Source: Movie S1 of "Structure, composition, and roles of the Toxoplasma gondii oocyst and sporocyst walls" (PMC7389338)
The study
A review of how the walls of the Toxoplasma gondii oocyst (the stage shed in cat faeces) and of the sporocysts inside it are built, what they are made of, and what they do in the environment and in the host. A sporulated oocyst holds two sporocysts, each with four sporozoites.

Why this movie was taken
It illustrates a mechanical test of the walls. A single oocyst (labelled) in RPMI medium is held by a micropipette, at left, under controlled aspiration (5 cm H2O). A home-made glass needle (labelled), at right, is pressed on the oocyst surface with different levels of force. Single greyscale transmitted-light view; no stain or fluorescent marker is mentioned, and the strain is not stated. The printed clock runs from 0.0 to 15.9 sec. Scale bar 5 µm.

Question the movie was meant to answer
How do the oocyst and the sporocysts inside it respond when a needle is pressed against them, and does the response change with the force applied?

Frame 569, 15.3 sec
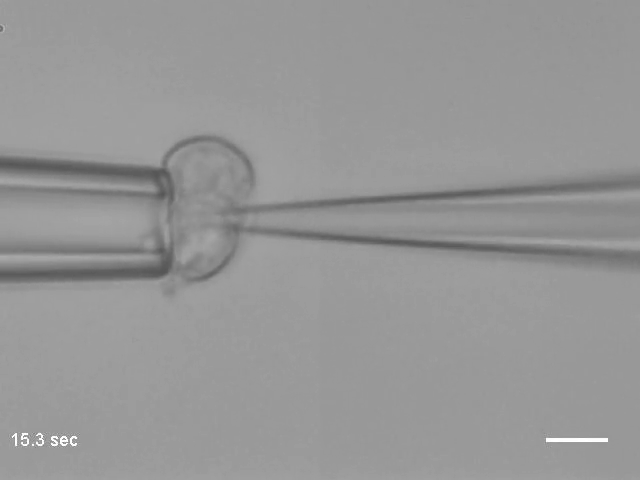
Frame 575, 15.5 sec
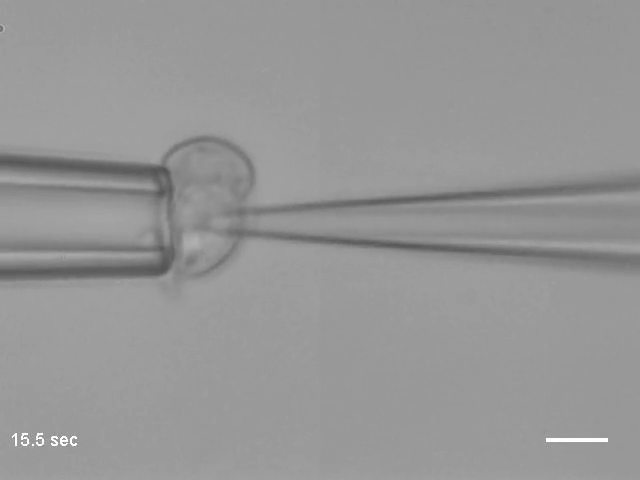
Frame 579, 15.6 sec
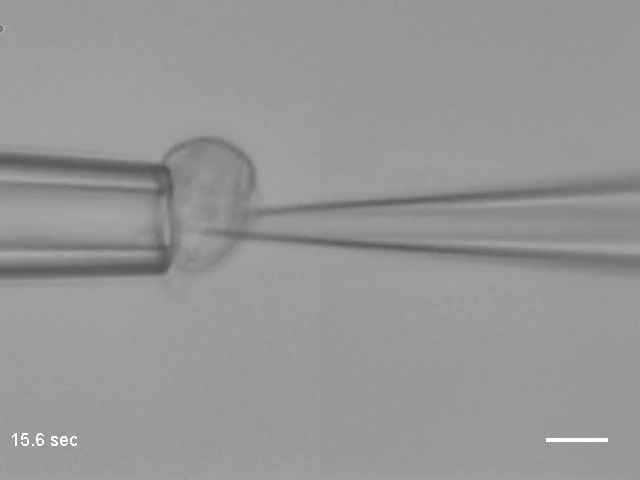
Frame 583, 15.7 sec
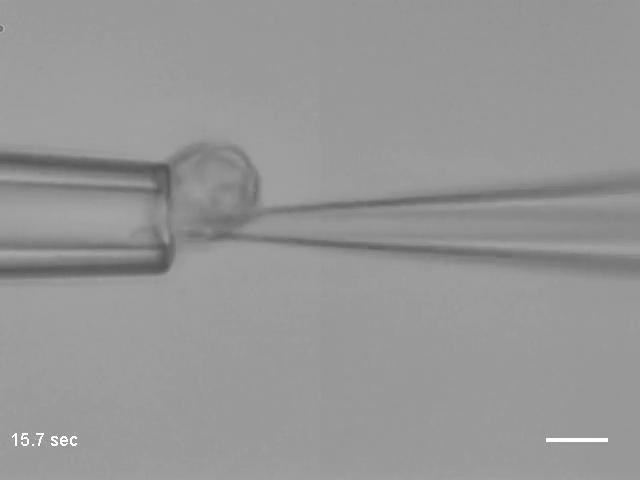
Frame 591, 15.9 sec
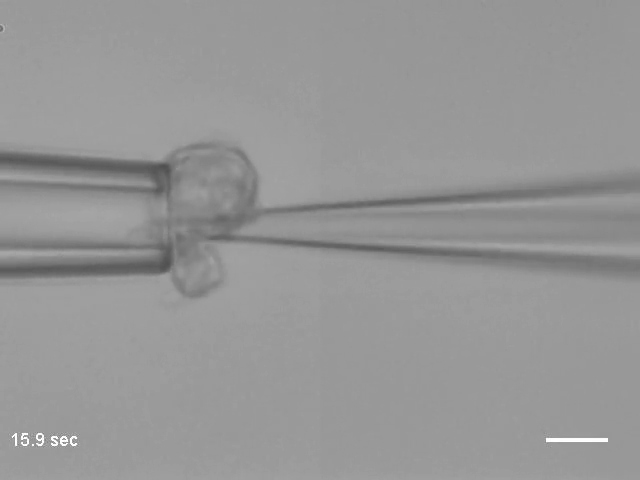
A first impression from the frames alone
A small bounded body with a pinched waist appears after the lobe vanishes. Seen: the nearer lobe is almost absent at 15.7 sec. By 15.9 sec a body of about 4 by 5 µm, with a continuous outline and textured contents, lies beside the needle and farther out than the old lobe. Known: each sporocyst has its own wall, distinct from the oocyst wall. Inference: the needle may have torn the oocyst wall and squeezed a sporocyst, or part of one, through a narrow opening without bursting it into a cloud. If so, the two walls fail separately, and mechanical breakage of the outer wall could release a still-protected sporocyst. The body is smaller than the sporocyst before the push, so partial emptying, trapping or tilt must be considered.

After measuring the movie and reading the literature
Crushed parasite egg squeezes out a small body
In the one oocyst filmed, material leaked beside the holding pipette and the shell then collapsed before a small, rimmed body popped out, but whether that body is an intact sporocyst, a damaged one, or a bulge of contents cannot be told from the movie.

No test available here can identify the ejected body: there is no wall marker, no depth, no viability dye, and the film stops about 0.1 s after it appears. The event is one ejection in one oocyst, and none of the other four movies has a needle.

A sporulated Toxoplasma oocyst has a tough outer wall around two sporocysts, each with its own sutured wall. The first reader proposed that the needle tore the outer wall and squeezed out a sporocyst without bursting it.

The body is real. The medium below the needle darkens by 12 grey levels at frame 587 and 21 at 589, against noise below 1. Frame 587 is largely a mixture of its neighbours, but it also has signal in a strip where neither neighbour has any, and 589 and 590 are sharp. The visible part measures about 4.8 x 4.2 µm. This is 53% of the resting sporocyst's area and 69% of the squeezed one, and a minimum because the top is hidden. The rim is clear on the free sides but weak toward the needle, with a notch. Neither a continuous outline nor a true waist is shown.

Two events came first. With the pipette registered, a puff appears beside its lip from frame 568 and disperses by 581; a control strip stays flat, and none of 11 sampled frames in 25-489 shows it. Then the near lobe's wall loses half its contrast, its edge lifts and vanishes by 581, and the other lobe's wall wrinkles. The outer wall has evidently failed; that is inference from collapse and leak.

What the body is remains open. I favour a damaged or folded sporocyst, or a large piece (about 50%), because it is small and angular beside the smooth free sporocyst in S3 and the legend says both walls ruptured. A whole, half-hidden sporocyst (about 25%) and a bulge of contents (about 20%) are not excluded. Three measurements went against my first version: pipette drift explained most of the early wisp, the boundary between sporocysts also weakens in earlier harmless presses, and internal texture gives no sign of emptying.

The paper already states that both walls ruptured and that mechanical methods can free intact sporocysts; sonication does so routinely. Dumètre 2013 on wall mechanics could not be opened. Only the order of events, in one oocyst, is undescribed in what I read. Interest is low.

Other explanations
1. Whole sporocyst, tilted or half hidden (reader's reading): about 25%. FOR: rim, texture, no burst cloud after ejection; mechanical methods do release whole sporocysts. AGAINST: small and angular visible part, notch; legend says sporocyst walls ruptured. 
2. Bleb, or sporozoites plus residual material bulging from the tear: about 20%. FOR: weak rim on the needle side; withdrew between 587 and 589 like an elastic bulge, though 587 is smeared. AGAINST: dark rim on the free sides. 
3. Codec artefact or passing debris: under 3%. FOR: 587 is largely a mixture of neighbours. AGAINST: 589-590 are sharp and 587 has signal where neither neighbour has any. 
4. Near lobe hidden behind the needle or defocused, then returning inside a continuous oocyst wall: under 5%. FOR: gap of only about 0.2 s. AGAINST: wrinkled outer wall, body beyond the old outline.

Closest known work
PMC7389338 (opened in passages, nearest): same movie; rupture of both walls stated; intact sporocysts released by sonication or grinding stated. Left undescribed: puff at the lip, then collapse, then a body, in one oocyst. 
PMC5027544 (opened in passages): same micropipette method; sonication gives >95% free intact sporocysts. No needle rupture in the passages read. 
PMC8496345 (opened in passages): sonication gives intact oocysts plus free intact sporocysts; inner sporocyst wall as second barrier. Chemical test, not single-oocyst crushing. 
PMC7248298 (opened in passages): sporocyst wall 'appears more fragile' and its mechanics need study. 
PMC3710823 (Dumètre 2013, Mechanics of the T. gondii oocyst wall): tried, not available, so a closer precedent there cannot be excluded. 
PMC7019727: seen in search only.

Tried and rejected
Went against my first reading: (1) pipette drift of up to 6 px explained most of the apparent early wisp at 556-563; the lead time was cut from 0.6 to 0.5 s. (2) Fading of the boundary between sporocysts also occurs in earlier presses and is withdrawn as evidence of sporocyst rupture. (3) Frame 587 is largely fitted by a mixture of neighbours, so my statement 'not a blend' was too strong and its size is not used; only the strip in a check shows real extra signal. (4) Similar interior texture gives no support for emptying. 
Not used: automatic areas (red contours include stray patches and needle); per-row waist widths; septum and top-wall values after 580 (detector jumps). Assumed volumes are dropped because the shape is partly hidden. The first script failed and was rerun.

